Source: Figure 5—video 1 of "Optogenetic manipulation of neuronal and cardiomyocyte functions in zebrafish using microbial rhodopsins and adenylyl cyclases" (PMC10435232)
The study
The authors express light-sensitive proteins from microbes in neurons or heart muscle cells of zebrafish larvae and test what light then does to swimming and to the heart.

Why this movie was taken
It is part of the test of how a light-gated cation channel, KnChR, acts on the heart. A living 4-day-old larva, anaesthetised and embedded in agarose, expresses KnChR-3.0-EYFP and the calcium sensor GCaMP6s in its heart muscle cells (shown in grey; GCaMP6s is brighter when calcium rises). EYFP is fused to the channel; the paper does not say how much it adds to the signal. The same blue light (470–495 nm, label at the bottom; emission 510–550 nm) both activates KnChR and excites GCaMP6s, so there is no GCaMP6s recording before stimulation. One panel, widefield fluorescence, CCD camera at 9 frames per second; the printed clock runs from 0.033 to 19.953 s. No scale bar.

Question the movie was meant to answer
Do the calcium signal and the movement or shape of the heart change during the light, and if so how, when and where?

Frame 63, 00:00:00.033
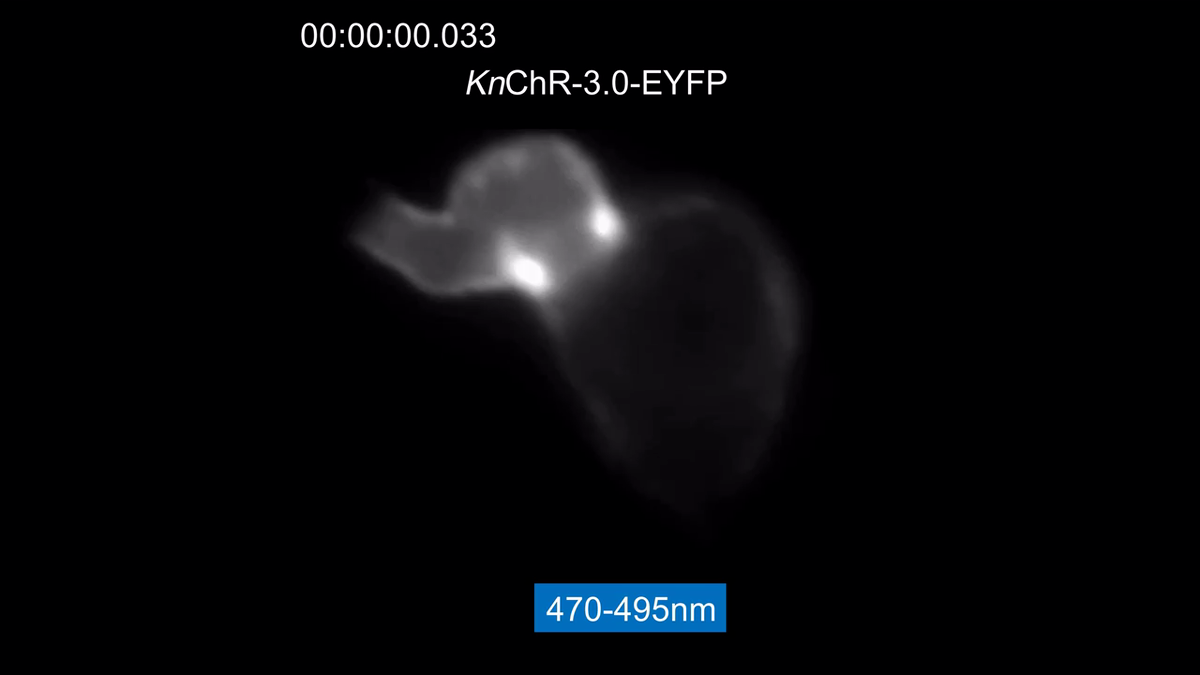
This is the two-chambered heart of a 4-day-old zebrafish larva. Normally, pacemaker cells at the venous inlet start each beat. Excitation crosses the atrium, slows at the atrioventricular canal, then spreads through the ventricle, which ejects blood into the outflow tract. In each cardiomyocyte, depolarisation opens calcium channels and the rise in calcium drives contraction, so GCaMP6s should normally brighten and fade with every beat. Light-opened KnChR lets cations in and depolarises the membrane. The experiment asks whether sustained depolarisation disrupts this cycle, for instance by holding sodium and calcium channels inactivated.

The large, thin-walled, dim chamber is probably the atrium, and the smaller, brighter one the ventricle, tapering toward its outflow end; faint patches along its wall may be early trabeculae. The two intense spots flank the constriction between the chambers, as expected for the atrioventricular canal muscle ring seen edge-on.

The atrium looks expanded, with low signal, as in a relaxed, filled chamber. The canal's brightness could mean high calcium, but also thicker muscle or more EYFP and GCaMP6s; likewise, the brightness difference between chambers need not be a calcium difference. The light is already on, so this is not an unstimulated baseline, and a single frame cannot show whether the heart is beating.

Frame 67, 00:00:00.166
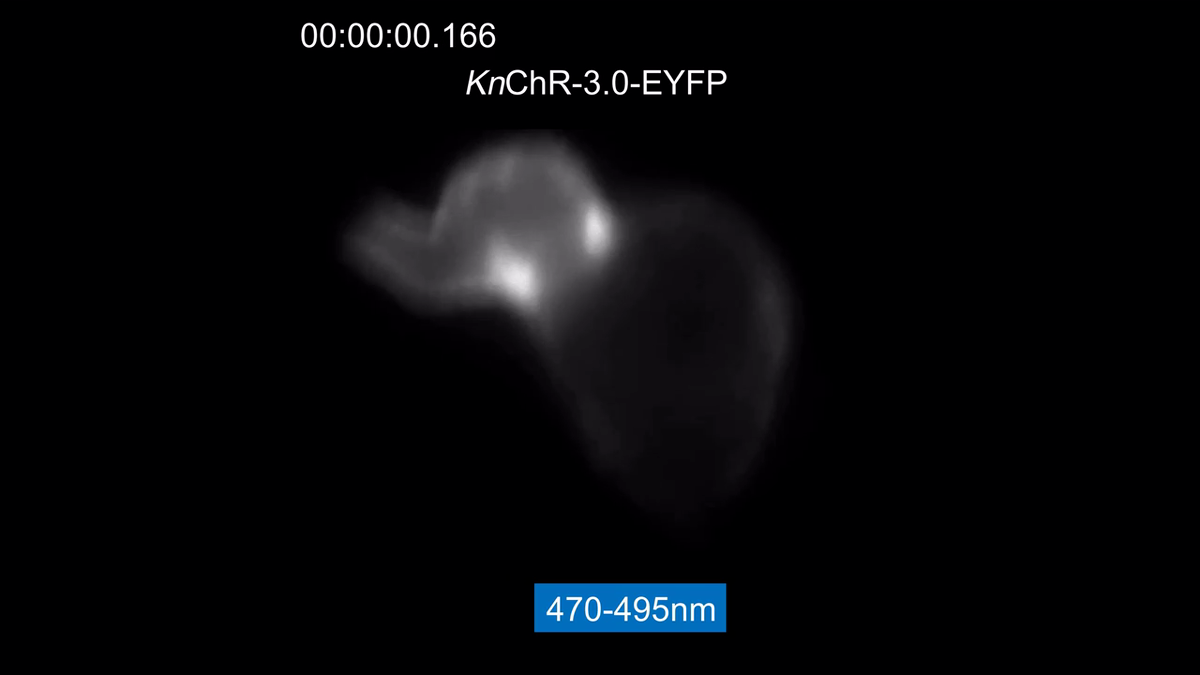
The whole heart moves shortly after the light comes on, so the movement need not be its own contraction. The outflow end, ventricle, canal muscle and atrium all shift the same way by similar amounts within one camera interval. The atrium keeps its width, with no inward squeeze. The canal opening widens by about a twentieth and the ventricle looks slightly broader, so the ventricle may also be relaxing after a last beat, although blur could exaggerate this. A tug from outside the heart could explain the shared shift, and one camera step cannot show whether a rhythm continues.

Signal at the canal falls and its two spots stretch, while the ventricular body keeps much the same brightness. Canal calcium may be falling, but motion blur and a focus change would also spread and dim these spots, so this is not yet evidence for a calcium decline. KnChR may already be depolarising the cells; no beat-like contraction is seen in this step.

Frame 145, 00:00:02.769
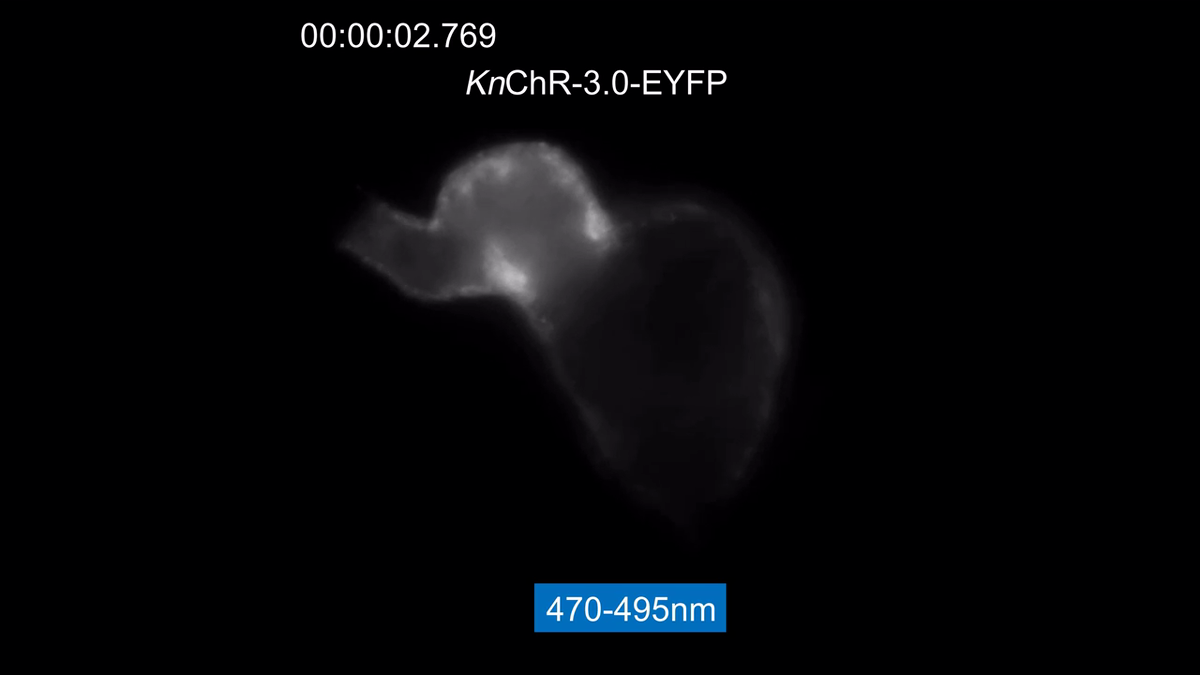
The heart has stopped beating in a relaxed state: by about 0.6 s both chambers have settled, and they then keep the same open outlines to 2.8 s, with no contraction or bright calcium transient evident. Small shifts from about 2.4 s move the whole heart without changing the chambers' shape. Larval hearts normally beat two or three times a second, so several beats appear to be missing. The walls and trabecula-like patches are now crisp, which suggests motion or defocus caused much of the earlier blur.

KnChR current probably holds the cardiomyocytes depolarised, leaving sodium and calcium channels inactivated so that new action potentials fail; sustained light on another depolarising opsin can arrest zebrafish hearts in a depolarised state (PMC8733579). Contraction sustained by high calcium is unlikely, because the atrium stays distended and the ventricle wide.

The canal muscle fades with a time constant of about 1 s after motion stops, and the outflow end and inner-curve ventricular wall dim too. This fits calcium being pumped back into stores and out of the cells, with GCaMP6s reporting it slowly, but bleaching of GCaMP6s or EYFP could contribute. The patches in the ventricle's outflow-side shoulder do not follow: they are a few per cent brighter by 2.8 s. Without a pre-light recording, this movie alone cannot prove that light caused the arrest.

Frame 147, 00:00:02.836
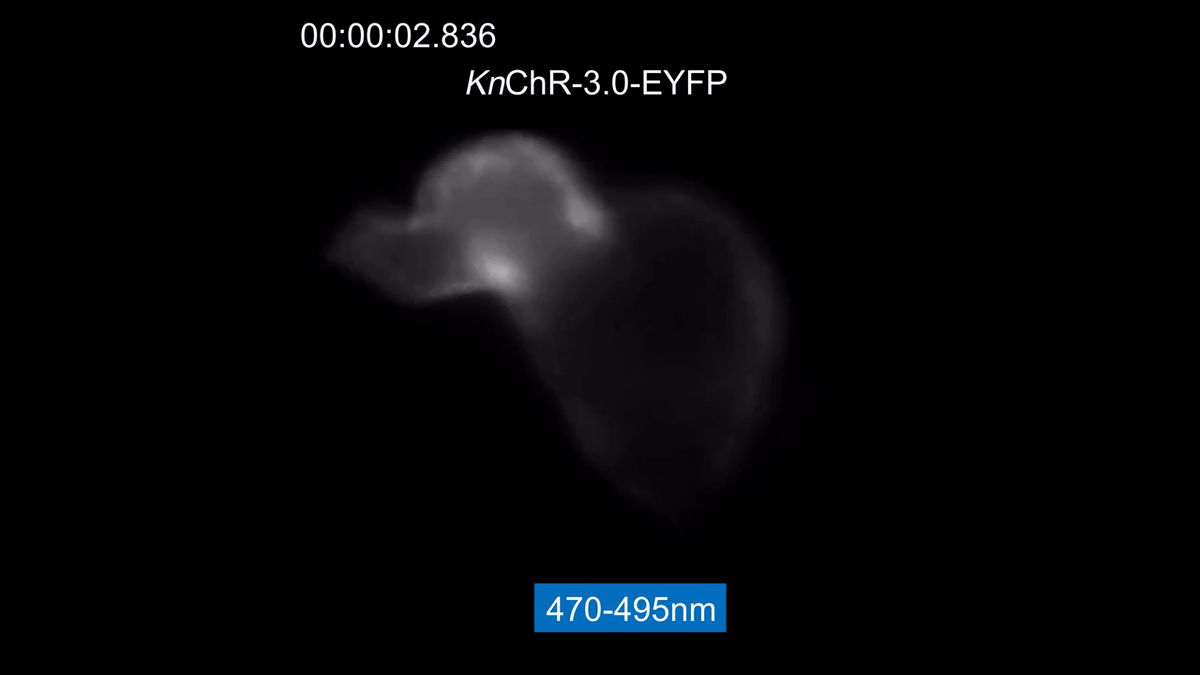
The still heart is suddenly displaced, but there is no convincing heartbeat. The ventricle, outflow end, canal muscle and atrium all shift the same way between consecutive camera images, about 0.11 s apart, and the walls and trabecula-like patches lose their sharpness together. Both chambers stay open: the atrium shows no clear inward squeeze, and the ventricle looks slightly broader rather than smaller. The ventricular wall and canal muscle also show no flash of GCaMP6s signal, as a calcium transient driving contraction should produce.

A likely cause is something outside the myocardium, such as a twitch of body or jaw muscle, or a shift of the sample or focus. A weak beat is less likely but not excluded, since defocus would spread the signal and hide a small calcium rise. The softer canal spots are therefore not evidence of falling calcium. The whole-heart shift at 0.166 s may have had a similar cause.

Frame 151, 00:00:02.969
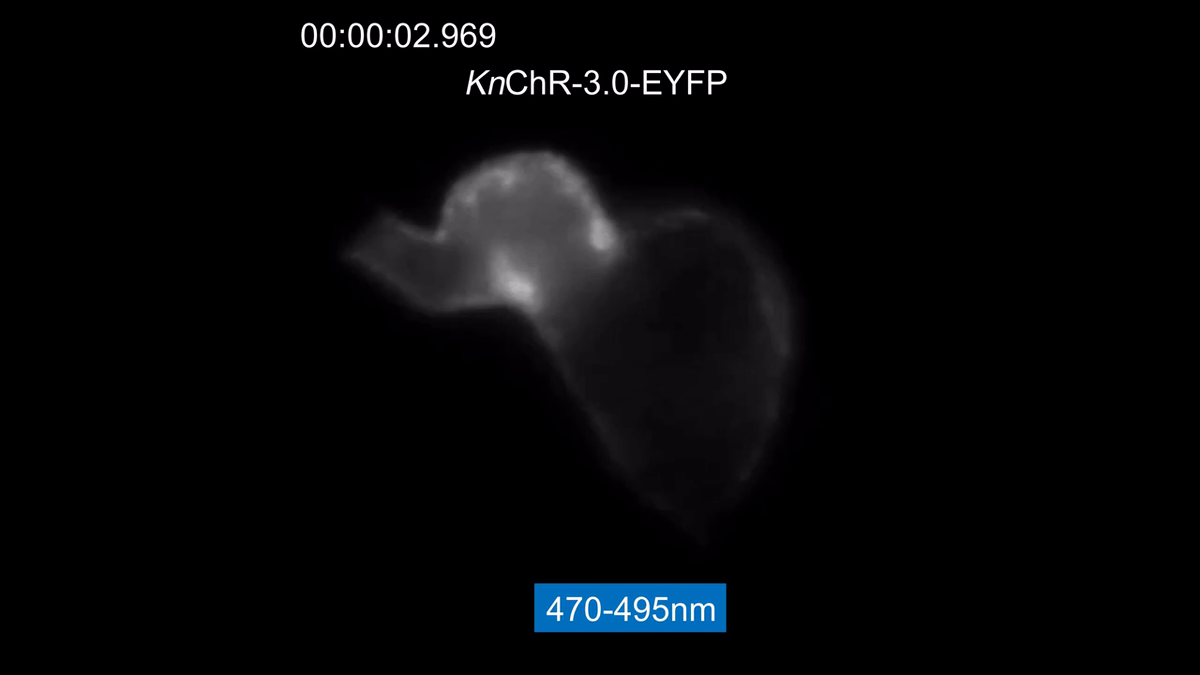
The heart swings back past its resting position, still without a beat. The ventricle, canal muscle and outflow end now lie on the opposite side of where they rested before the jolt, the outflow end slightly tilted, while the atrium has moved in the same direction but ends nearer its resting place. The ventricular wall and trabecula-like patches regain much of their sharpness. The atrium remains distended and the ventricle open. The ventricle looks slightly narrower than in the blurred view, whereas a chamber refilling after a contraction should widen.

Calcium also argues against a beat. GCaMP6s usually reports a transient with a decay of hundreds of milliseconds, so a beat at 2.84 s should have left the muscle brighter now, yet only modest local brightening accompanies the return of focus. A to-and-fro swing of the whole organ points to a tug from body or jaw muscle, or a sample shift, rather than a weak beat, although at 9 frames per second a small, fast contraction could be missed. The canal spots regaining definition confirms that their softening was mainly defocus. The myocardium probably remains electrically silenced, with KnChR current continuing under the light.

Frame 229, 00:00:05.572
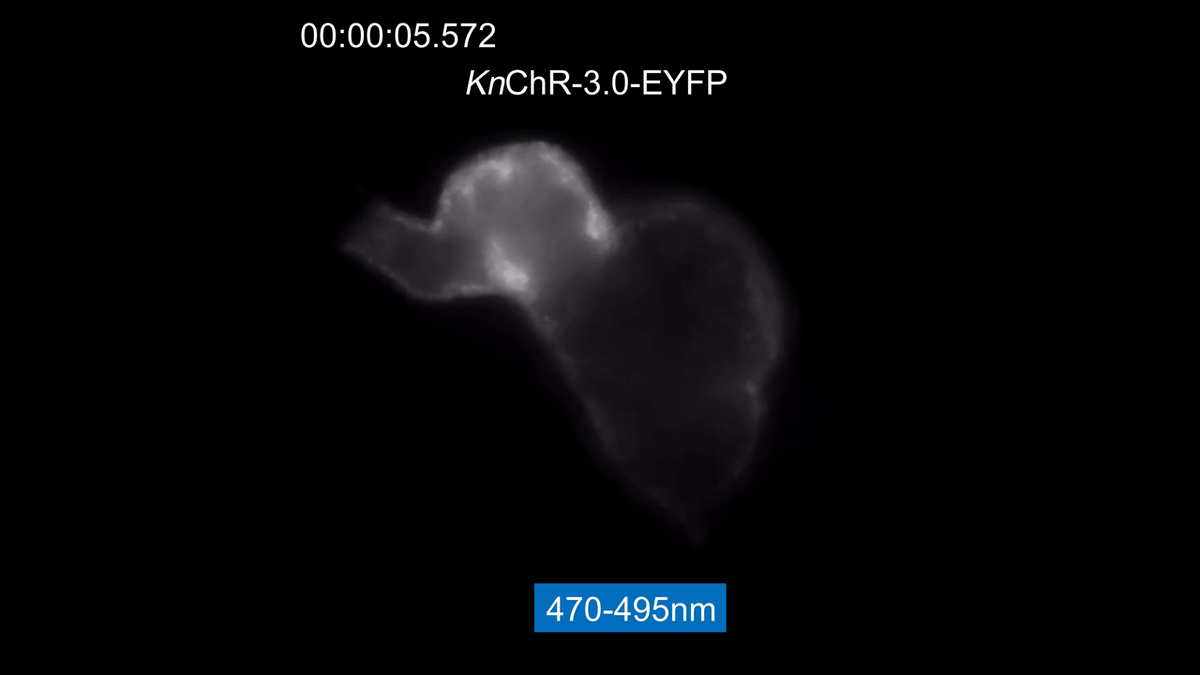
The heart remains without a clear beat, but it is jolted again and its arrested shape starts to give way at the atrium. After returning close to rest by about 3.4 s, the whole heart is displaced at about 3.6 s and repeatedly from 4.4 to 5.0 s. During these jolts the ventricle, canal and outflow end move together, whereas the atrium's outer wall follows less, so the atrium is briefly squeezed by about a twentieth. It does not fully re-expand: its outer wall is flattened by 4.2 s and carries a distinct notch by 5.2 s, which persists at 5.6 s.

Pressing of the displaced heart against neighbouring tissue could dent a thin, arrested wall in this way, perhaps as pressure falls and blood leaves the atrium. A weak atrial contraction that pulls the ventricle toward it is not excluded at 9 frames per second, but no calcium flash that then fades accompanies a jolt. Local sustained tone could also keep the dent open. The brighter point at the notch may be overlapping wall rather than calcium.

The ventricle keeps its outline and shows no transient, yet its outflow-side patches brighten steadily, by about a sixth from 3.4 to 5.6 s, while the canal muscle dims only slightly. Calcium may be starting to accumulate there although excitation stays silent; bleaching cannot explain it.

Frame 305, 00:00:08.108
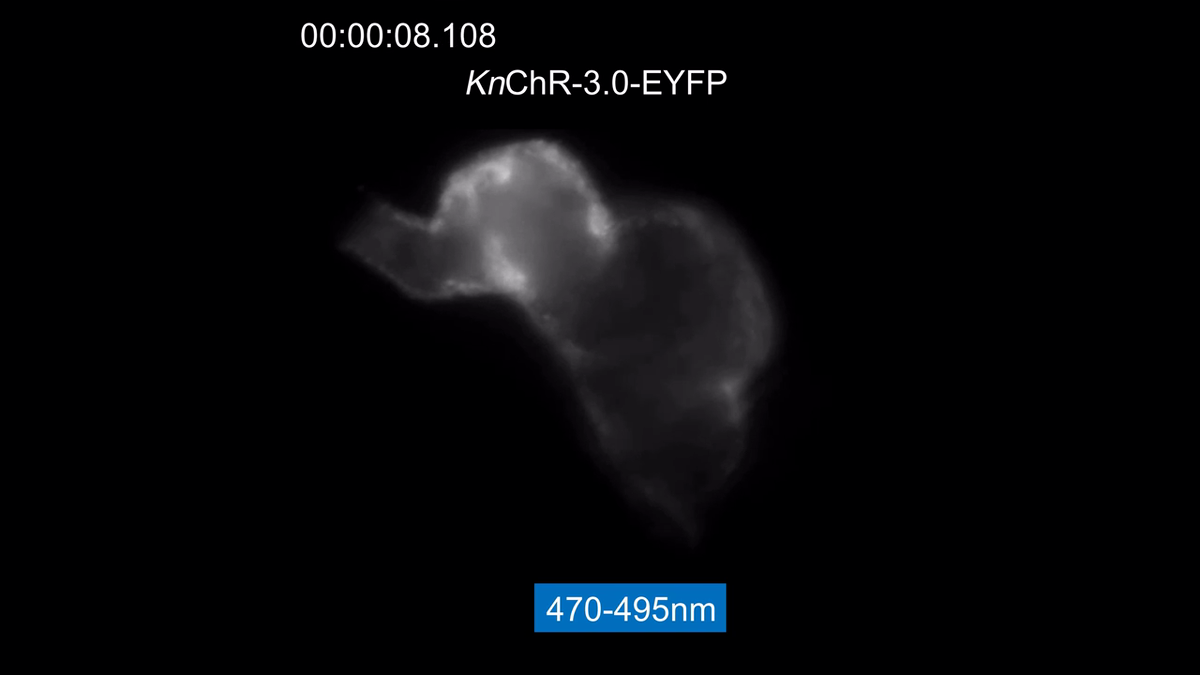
The arrested atrium now seems to be slowly tightening rather than simply folding. Its outer notch deepens steadily, a shallower indentation forms in the opposite wall, and the outer bulge draws in, so the chamber loses about a twentieth of its width, with no relaxation or return of a beat and no further jolts. The atrial wall also looks thicker and brighter, while the ventricle keeps nearly the same outline.

KnChR current probably keeps the atrial cells depolarised, letting calcium build up through the channel itself, residual calcium channels or the sodium–calcium exchanger, and so driving a low, sustained contraction. KnChR does pass calcium, about a quarter as readily as sodium (PMC7902849). Bleaching cannot explain brightening, but a shrinking wall also packs more GCaMP6s and EYFP into each area, so a calcium rise is not proven. Passive emptying could still contribute. The ventricular patches brighten by nearly a further fifth without a clear shape change, so compaction explains their rise less well and early calcium loading is plausible.

My earlier view that sustained, calcium-driven contraction was unlikely fits only the first seconds: beating stopped in a relaxed state, and tone may be developing afterwards.

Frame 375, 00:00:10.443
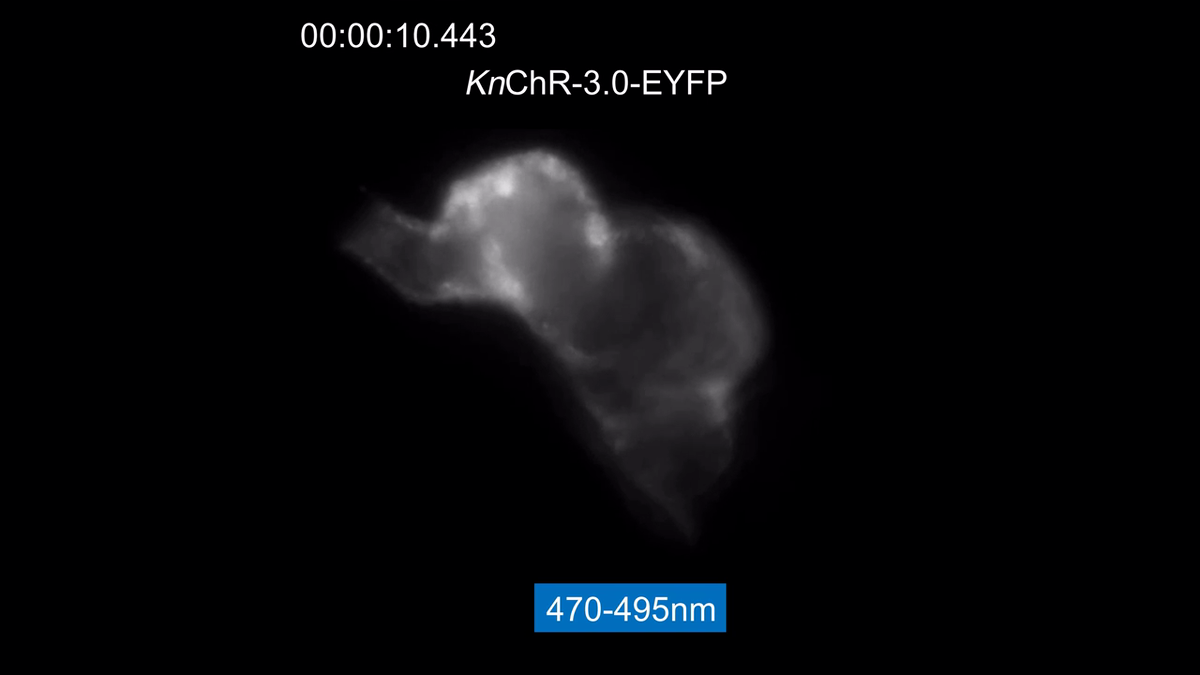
The slow tightening continues in the atrium, still with no beat, and from about 8.5 to 9 s the ventricle is drawn after it. The atrium's outer bulge retracts, its notch moves further inward and the opposite wall gathers into small folds, while the whole chamber brightens. The ventricular dome, its outflow-side shoulder and both sides of the canal sink together toward the atrium while the outflow end stays in place, so the ventricle mainly tilts. It narrows only beside the outflow end, by about a twentieth, and its trabecula-like patches become brighter and more compact. None of this relaxes.

The atrial change strengthens the case for calcium-driven tone there: the wall shortens, thickens and brightens without a pause. The ventricle needs no contraction of its own to explain most of its movement, although weak tone near the outflow end is possible. With KnChR open, calcium entry probably outpaces removal in both chambers. The atrium may yield first because its wall is thin or its cells more sensitive; that is a guess.

Passive emptying into the vessels could still shrink the atrium, and tissue compaction or a slight focus change could account for some brightening.

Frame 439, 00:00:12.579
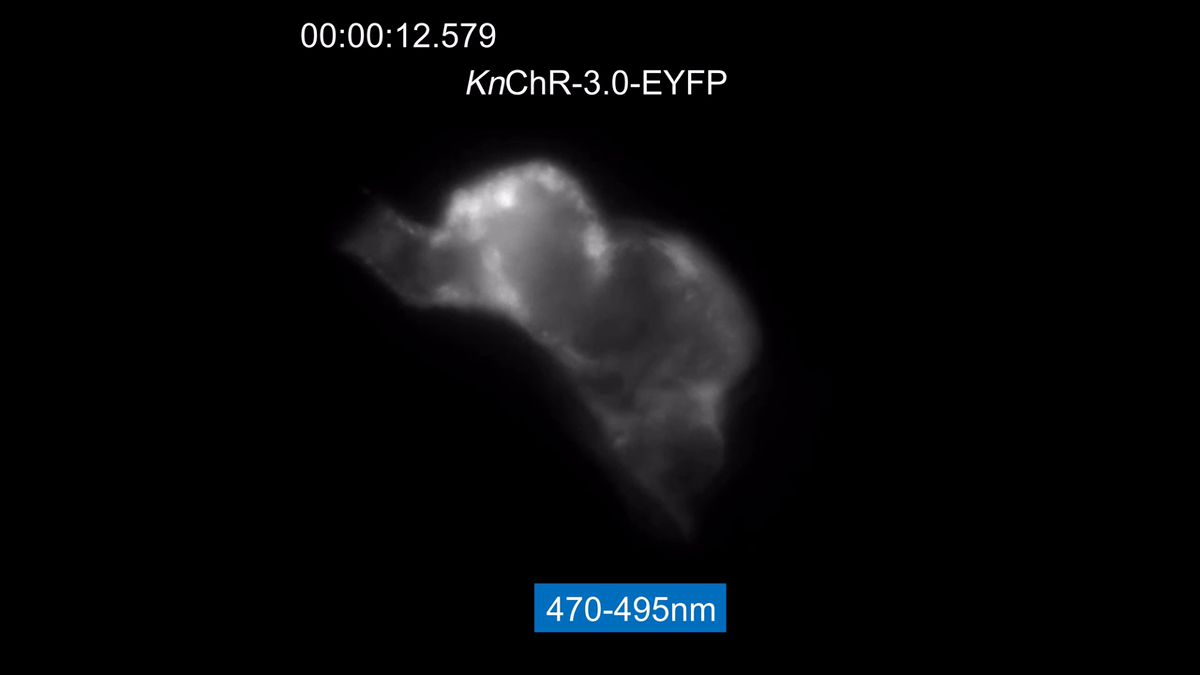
The tightening continues slowly and without a beat, most clearly in the atrium. Its outer wall draws in by small steps that do not reverse, its canal-side roof sinks, and the part beyond the notch narrows. Its wall patch brightens and folds inside the chamber become more distinct, as expected if the muscle layer is shortening and gathering up.

The ventricular dome, its bright patches and the outer canal muscle move together toward the atrium while the outflow end stays nearly in place. The ventricle is therefore probably still being pulled and tilted as the atrium shrinks, with only slight narrowing of its own.

The ventricular patches brighten by about an eighth, which fits calcium slowly accumulating under sustained KnChR depolarisation and opposes bleaching. With no flash spreading between chambers, this is not a normal transient. Compaction of labelled muscle, focus and passive atrial emptying remain alternatives.

